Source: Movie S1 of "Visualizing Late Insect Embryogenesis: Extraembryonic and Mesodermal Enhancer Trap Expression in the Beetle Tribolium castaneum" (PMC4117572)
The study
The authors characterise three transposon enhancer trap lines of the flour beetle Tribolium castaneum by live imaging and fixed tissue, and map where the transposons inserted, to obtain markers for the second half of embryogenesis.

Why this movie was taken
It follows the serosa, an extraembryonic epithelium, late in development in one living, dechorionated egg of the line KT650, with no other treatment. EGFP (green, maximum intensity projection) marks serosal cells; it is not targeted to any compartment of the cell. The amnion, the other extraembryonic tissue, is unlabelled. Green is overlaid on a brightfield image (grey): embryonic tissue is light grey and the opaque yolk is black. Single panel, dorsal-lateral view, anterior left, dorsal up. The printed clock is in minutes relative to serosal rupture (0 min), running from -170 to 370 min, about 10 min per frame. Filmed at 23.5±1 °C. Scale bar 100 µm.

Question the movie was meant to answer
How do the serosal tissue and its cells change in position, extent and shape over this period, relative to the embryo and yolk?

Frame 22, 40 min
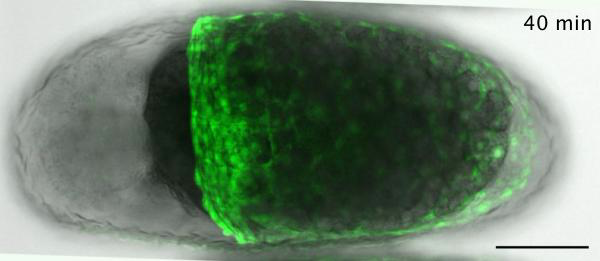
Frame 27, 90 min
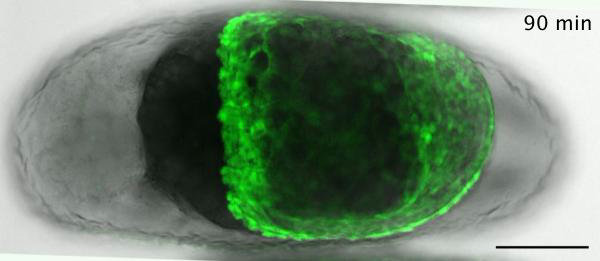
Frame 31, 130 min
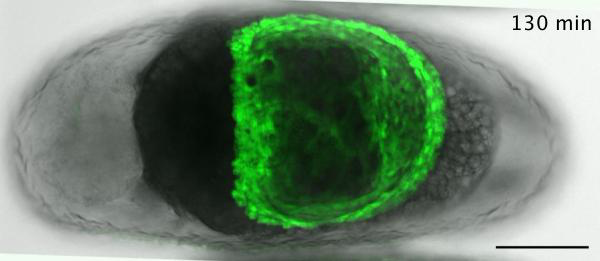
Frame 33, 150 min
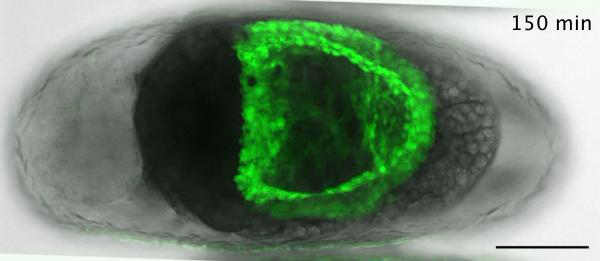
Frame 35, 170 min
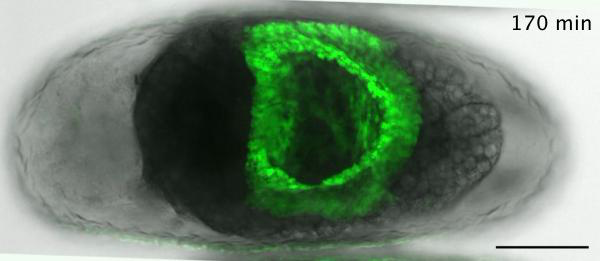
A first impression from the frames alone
A round, bright-bordered hole forms in the compacting serosa, moves with the tissue and is squeezed shut. Seen: a dark round gap about one to two cells wide, partly outlined by bright EGFP, is sharp from 60 min and may begin as a vaguer dark area at 30–40 min. It moves posteriorly and ventrally with the sheet, roughly 25 µm by eye, narrows to a slit-like oval by 130–150 min and is barely recognisable at 160 min. The notes do not mention it. Established: the serosa is a continuous epithelium, and untargeted EGFP should fill its cells. Inference: it could be a cell that lost EGFP or is dying, a true hole opened by tension, or a yolk globule bulging against thin cells that have not thickened. A hole that closes would mean the contracting sheet tolerates or repairs gaps. A late, uncompacted cell would mean that the flat-to-tall change is not uniform between neighbours.

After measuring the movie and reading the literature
Dark round gap in shrinking beetle egg membrane
In one beetle egg, a dark round patch about 20 micrometres wide rides along with the contracting outer membrane and fades over about 100 minutes; it may be thin cells or a real hole, which this movie cannot settle, and a second dark gap beside it is only a fixed spot in the image.

Two things limit this finding: it is one gap in one embryo, and the tests that would name its cause (an optical stack, a membrane or death marker, more embryos of the line) cannot be run on a projected movie. Movie S2 does not resolve the serosa.

What is seen is real. As the beetle serosa contracts after rupture, its cells thicken from the free edge backward. Just behind the thick band, dorsally, a dark round gap appears by 60 min, about 19-23 µm wide until 100 min, 13.5 µm at 150 min and lost by 170 min. It moves 23 µm while the eggshell is still, and nearby serosal patches move the same way. Its diameter falls to 0.58 of the start while the spacing of two flanking patches falls to about 0.42, so no special closing process is needed.

One correction matters. The smaller dark gap beside it is not in the tissue. It sits at pixel (251,81) in all 11 frames from 60 to 160 min while the band slides past, and again in all 8 frames from 260 to 330 min. It is best read as a fixed obstruction.

What is the large gap? Against thin tissue: in 6 of 6 frames from 60 to 110 min its interior is at bare-yolk level (5-10 against 6.5), below almost all flat serosa sampled (median 19-22), and at 80-90 min darker than every flat pixel measured. A second moving gap lower in the band does not go that dark (18-22). I also could not trace the gap back to a pre-rupture polygon. For thin tissue: the darkest flat patches reach 7-10, the gap lies exactly where cells are about to thicken, and the authors describe streak polygons over yolk that persist in the moving serosa. The bright spot left behind is the old lip, tracked throughout, which argues against an extruded cell. I put thin late-compacting serosa at about 50% and a real opening at about 20-22%; folds and abnormal cells share most of the rest. All of these causes are inference.

No hole was found in the source text read, and Figures 1 and 2 do not show this time window. The nearest opened paper, PMC4786423, reports holes in amniotic cells that enlarge at rupture and says serosal integrity is maintained during withdrawal. What remains new is a single shrinking gap of unknown nature: a minor detail, worth pursuing only with the original stack.

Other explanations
True opening carried and squeezed shut: about 0.22. For: bare-yolk level in 6 of 6 early frames, one-sided bright lip. Against: darkest flat patches read 7-10, almost as low; the later rise in signal may be filling or blur from a closing edge.
Oblique fold or pit: about 0.12. For: lip brightest on one side, graded interior. Against: outline closed in frames 24-33; no z data.
EGFP-poor, dying or extruded cell: about 0.08. For: one to two cells wide. Against: the bright spot left at frames 35-39 is the pre-existing antero-dorsal lip, tracked from frame 24 (match 0.92-0.98, peak 149-209), not new debris. No death marker.
Other (e.g. an unlabelled body carried on the tissue): about 0.08.
Fixed occluder: excluded for the large gap, which moves; best explanation of the small one, in all 19 frames listed. Codec artefact: very unlikely, persists over about ten frames.

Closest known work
Nearest: PMC4786423 (Hilbrant et al. 2016, opened in passages): intracellular holes in amniotic cells start rupture (followed in three specimens) and enlarge; serosal cells seem to flatten and some partly dissociate at rupture, 'although epithelial integrity is maintained during withdrawal'; ectopic tears after Tc-zen2 RNAi. What is left as new: one dark gap in wild-type serosa followed while it shrinks, of unknown nature.
PMC4117572 (source, opened): streak polygons in the same line; no single gap followed.
PMC3828757 (opened in passages): squamous-to-pseudostratified serosa, folding and cell death; no gap found.
PMC12402285 (opened in passages): Drosophila amnioserosa apoptotic delamination; a different tissue and fly, relevant only to the dying-cell rival.
PMC11274815 (opened in passages): serosal identity after Tc-zen1 RNAi; no matching gap.

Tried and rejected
Treating the two dark gaps as a pair: rejected, the small one is fixed. Linking the gap to a pre-rupture polygon by backtracking: failed. The first report's claim that other gaps 'fade in step with compaction' was by eye; on measurement only one other gap supports it, with ambiguous identity after frame 25, and simple darkest-disc tracking of that gap drifted away into flat serosa. Interior EGFP as proof of a hole: not decisive, since the darkest flat serosa is nearly as dark and the fixed spot itself reads 11-17 through blur. Half-depth area leaked in several frames, replaced by closed contours. Red channel showed only ringing around green edges. Movie S2 unusable as repeat or control.

